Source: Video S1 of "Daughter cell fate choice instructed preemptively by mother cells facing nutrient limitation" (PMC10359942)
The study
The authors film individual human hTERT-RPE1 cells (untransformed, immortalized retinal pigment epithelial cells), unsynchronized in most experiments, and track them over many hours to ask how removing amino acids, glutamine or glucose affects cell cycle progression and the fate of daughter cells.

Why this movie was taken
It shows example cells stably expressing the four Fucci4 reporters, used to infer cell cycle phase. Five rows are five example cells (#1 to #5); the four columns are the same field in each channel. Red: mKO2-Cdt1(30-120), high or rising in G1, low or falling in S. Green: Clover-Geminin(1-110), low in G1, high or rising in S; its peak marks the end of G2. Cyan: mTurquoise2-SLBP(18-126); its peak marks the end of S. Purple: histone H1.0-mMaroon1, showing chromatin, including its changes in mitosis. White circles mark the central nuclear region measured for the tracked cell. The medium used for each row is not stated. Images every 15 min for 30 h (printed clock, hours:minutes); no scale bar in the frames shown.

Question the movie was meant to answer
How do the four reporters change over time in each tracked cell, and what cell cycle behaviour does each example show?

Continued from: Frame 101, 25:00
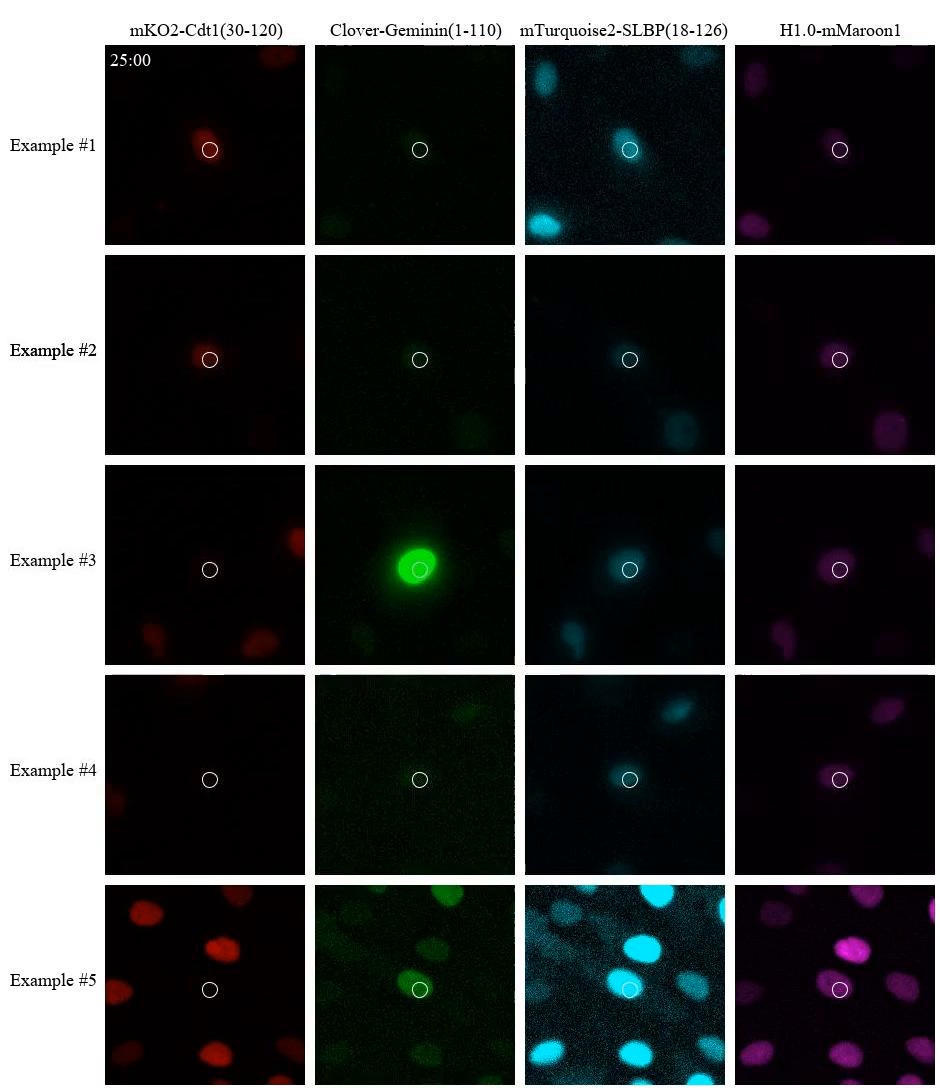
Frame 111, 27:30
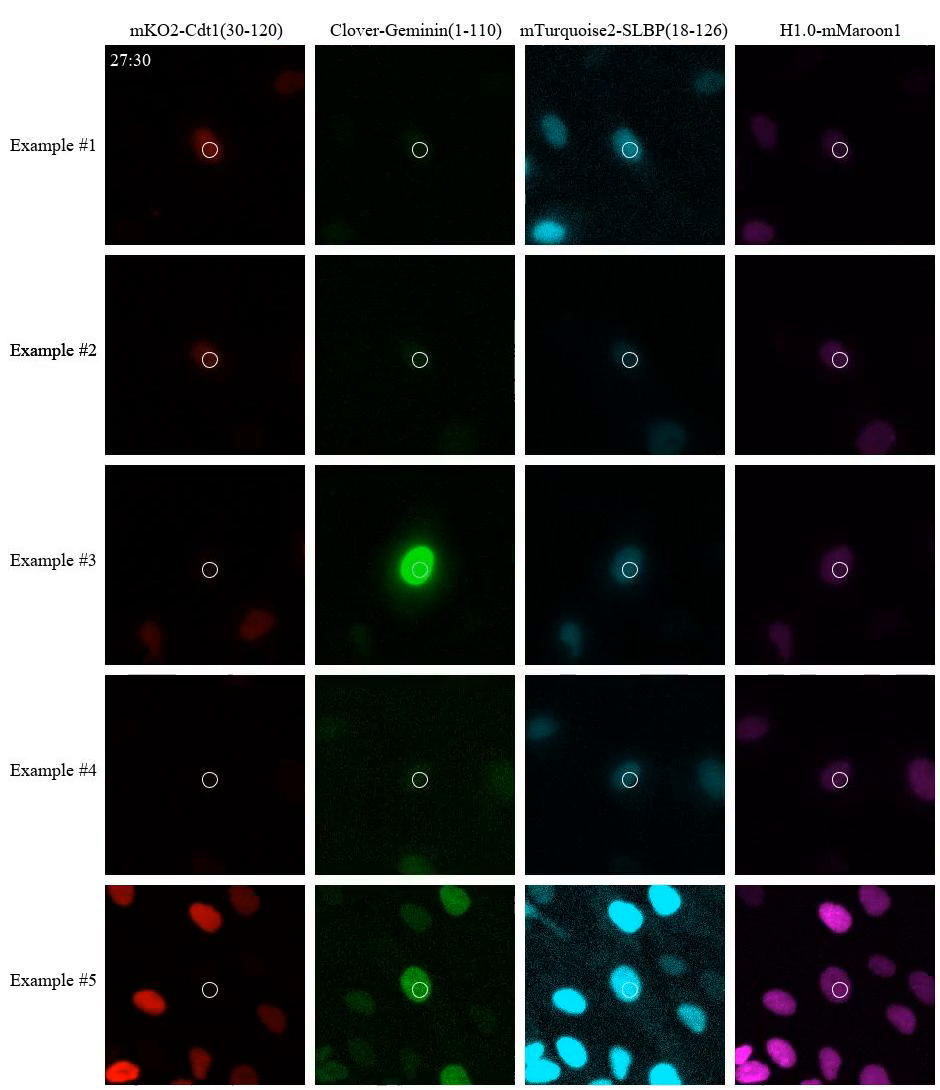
The tracked daughter of #5 is continuing through S phase. Its nuclear Geminin climbs by about half and Cdt1 stays absent, so APC/C-Cdh1 has remained off. The nucleus widens and SLBP stays strong, as expected while DNA is still being replicated. SLBP looks slightly less saturated by 27:30, but dilution in a larger nucleus could explain that, and it is far from an end-of-S loss.

Neighbours arriving beside #4 carry detectable Geminin, one with a large, chromatin-rich nucleus, so S or G2-like cells can exist and be seen in this field. #4 itself still has neither Geminin nor Cdt1. Display scaling therefore cannot explain its missing Geminin, but weak expression of either reporter still could: early in the record a neighbour of #4 divided with almost no visible Geminin.

#3 holds high Geminin with SLBP after 27 hours and shows no condensation, extending its probable S-phase stall. #1 and #2 keep Cdt1 without clear Geminin; #2's SLBP is essentially steady, as expected if it has not moved through S.

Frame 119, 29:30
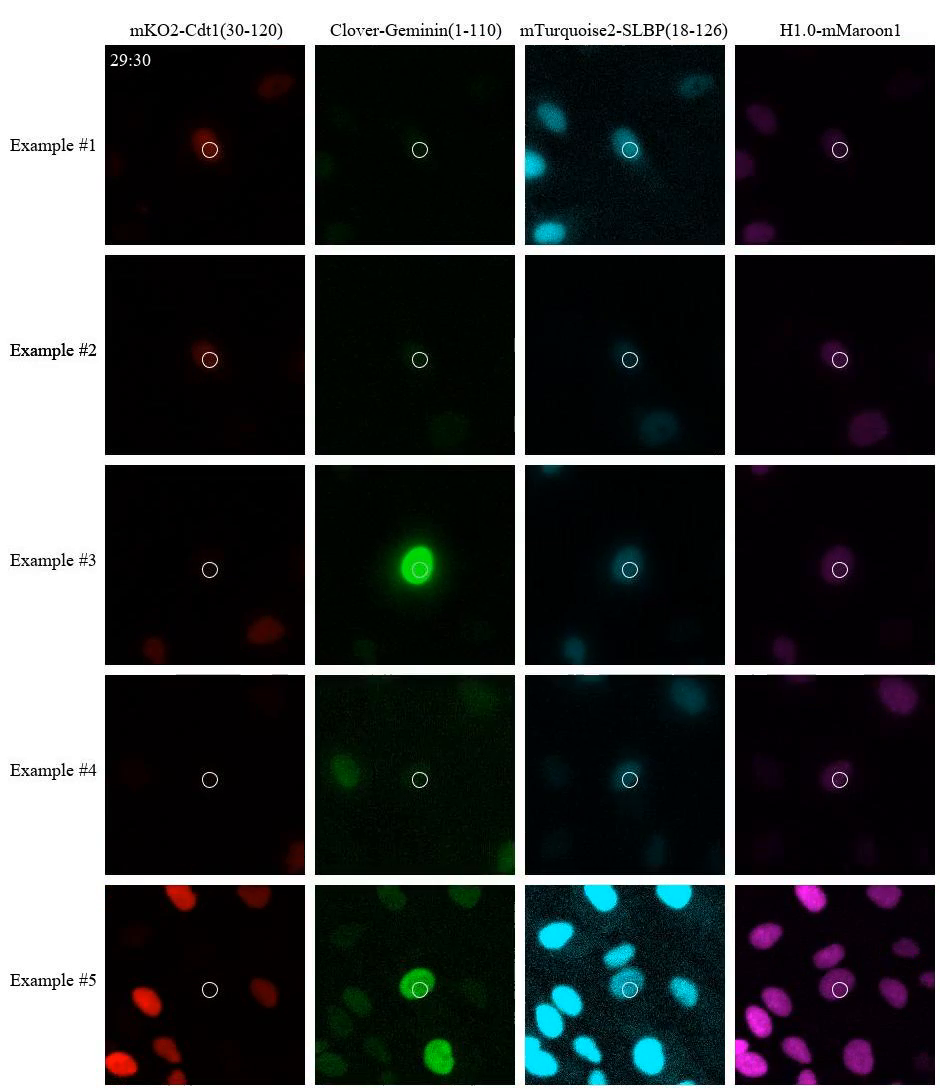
The tracked daughter of #5 is probably reaching the end of its second S phase. Its SLBP falls by about a third, from near-saturated at 27:30 to much dimmer by 29:30, while Geminin rises and stays confined to the nucleus. That confinement makes envelope leakage an unlikely cause. The large nucleus may dilute SLBP slightly, but Geminin rises in the same nucleus and a Geminin-rich neighbour keeps saturated SLBP, so selective destruction fits better. Some SLBP remains, so G2 is near rather than established. Counted from the Cdt1 downturn soon after 20:30, about seven hours passed before the fall began and about nine have passed by 29:30, similar to the mother's timing.

A neighbour at the edge of this field forms a compact, bright chromatin bar at 28:45, fitting metaphase; by 29:00 it has become two separated bars, as in anaphase, and by 29:15 these have loosened into dimmer nuclei. It shows almost no Geminin even at the plate, so weak reporter expression can hide the cycle state of a dividing cell.

#3 shows no comparable SLBP fall after more than 29 hours of Geminin, so its probable S-phase stall stands. #1 and #2 keep Cdt1 without clear Geminin, and #4 still lacks both.

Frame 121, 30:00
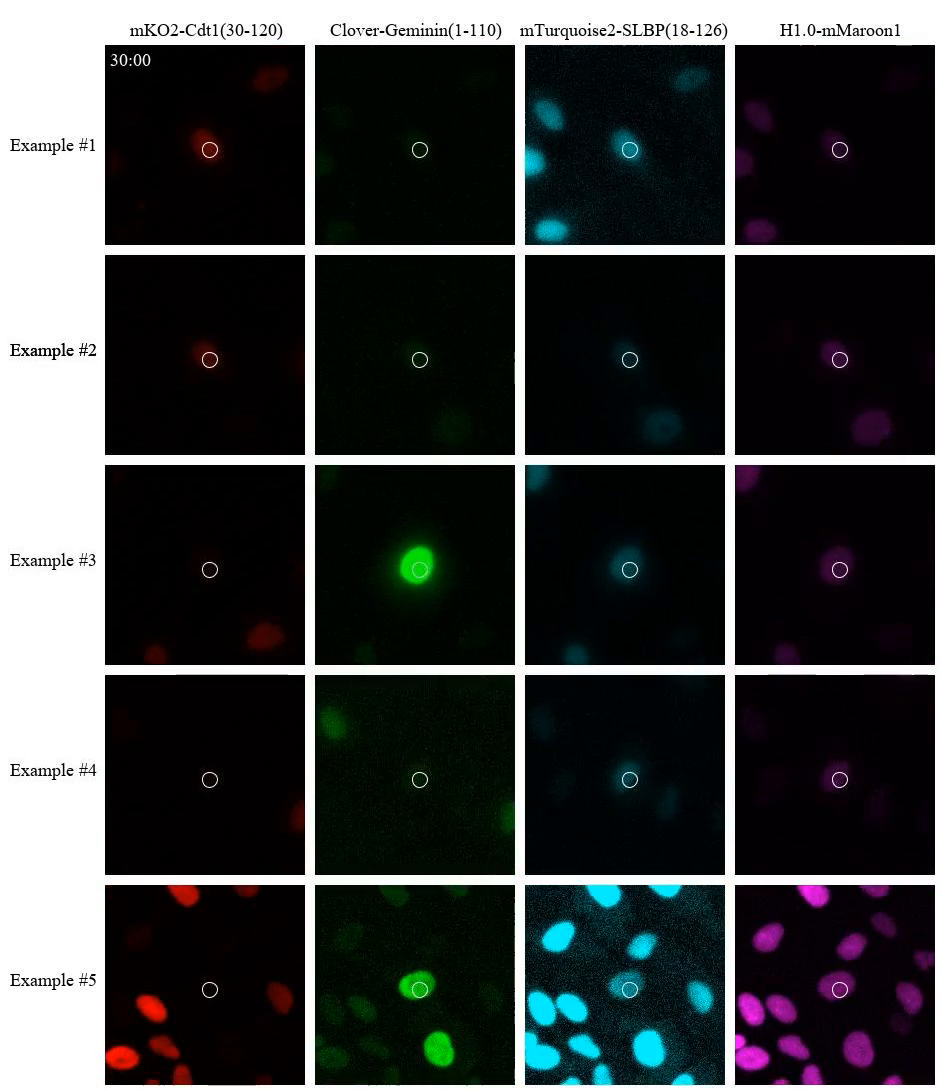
The tracked daughter of #5 ends the recording at the S/G2 boundary. Its SLBP dims further, still without disappearing, while Geminin keeps rising and stays confined to a smooth interphase nucleus. Neighbours keep near-saturated SLBP, so the continuing loss remains specific to this cell and supports end-of-S destruction. Its second mitosis lies beyond the record.

Over 30 hours none of the other tracked cells divides. #1 and #2 hold Cdt1 without clear Geminin, as expected if APC/C-Cdh1 stays active and CDK2 activity never rises enough for S entry. #2's Cdt1 has grown about fourfold from almost nothing; in a companion movie of this study, a cell labelled quiescent also accumulates Cdt1 for 30 hours. #3 keeps Geminin with persistent SLBP, most consistent with a stall in S. Its SLBP total has fallen only about a third in 30 hours, unlike the rapid losses seen around #5, but a G2 arrest remains possible and reporters alone cannot show whether replication forks are moving. #4 lacks both Cdt1 and Geminin and is probably G0/G1-like, unless it expresses the reporters too weakly to tell.

Nutrient limitation could produce these arrests, probably through reduced growth signalling before S or nucleotide shortage within it, but the media are not stated, so the cause remains open.

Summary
RPE1 cells time reporter destruction to cell cycle transitions. Cdt1 accumulates in G1. Geminin accumulates once APC/C-Cdh1 shuts off and vanishes after anaphase, and SLBP normally falls as S ends.

Of the tracked cells, only #5 cycles. Its Cdt1 peaks near 02:30 and is gone by about 05:00 as Geminin rises; SLBP falls from about 10:30. It rounds by 11:30, separates its chromatin at 11:45 and clears Geminin by 12:00. The followed daughter rebuilds its nucleus by 13:45, builds Cdt1 from about 15:00 to a peak near 20:30 that matches its mother's, then clears it by about 23:15 as Geminin rises. It loses much of its SLBP between 27:30 and 30:00, reaching probable late S or early G2. The Cdt1 peaks are about 18 hours apart. Its sister's chromatin also loosens, but the sister is not followed.

#3 loses Cdt1 by about 12:00 to 13:00 but holds Geminin and SLBP to 30:00 without dividing. #1 carries Cdt1 throughout, and #2 accumulates it about fourfold, both without clear Geminin. #4 lacks clear Cdt1 and Geminin. None of these four divides.

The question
The movie answers this partly. #5 is clear: frames 00:00, 07:45, 12:00, 22:15 and 30:00 show G1, S/G2, division, G1/S re-entry and a late-S-like SLBP fall. #1 clearly shows persistent G1-like reporters. #2 shows a slow, sustained Cdt1 rise without S entry, as expected for long G1 or G0. #3 shows prolonged arrest after S entry (07:45 to 30:00); retained SLBP favours S, but G2 is not excluded. #4 does not divide and is probably G0/G1-like, though some neighbours divide with almost no visible Geminin, so weak reporter expression leaves its phase uncertain. Display saturation hides the start of #5's first SLBP fall and any late Geminin change in #3. Unstated media prevent linking any behaviour to a nutrient.

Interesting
1. #3 clears Cdt1 over about twelve hours while Geminin is already high, whereas #5 and its daughter each need under three. Weak SCF-Skp2 or CDK activity could let #3 enter S without sustaining replication. The slow decline is clear; the cause is a guess. A CDK2 sensor, PCNA foci and EdU pulses would test it.

2. Cells enter mitosis with different amounts of SLBP. #5 loses part of it in its last hour before rounding and passes the rest to its daughters (12:00); one neighbour fills with it at metaphase (14:00), yet another divides with little (08:15). Destruction may start at different times relative to mitosis, or reporter expression may outpace it. The difference is clear, but saturation limits comparison. Unsaturated traces, PCNA and endogenous SLBP staining would separate these.

3. At 20:30 the tracked daughter and several neighbours carry similar Cdt1. The daughter then degrades it and enters S, while neighbours keep accumulating it without Geminin to 30:00 as the field becomes crowded. Contact inhibition could hold neighbours in G1, or inherited CDK2 activity or mitogen signalling could favour the daughter. I am fairly sure of the split, not the cause. Varying plating density, with p27, p21 and CDK2 measurements, would test it.

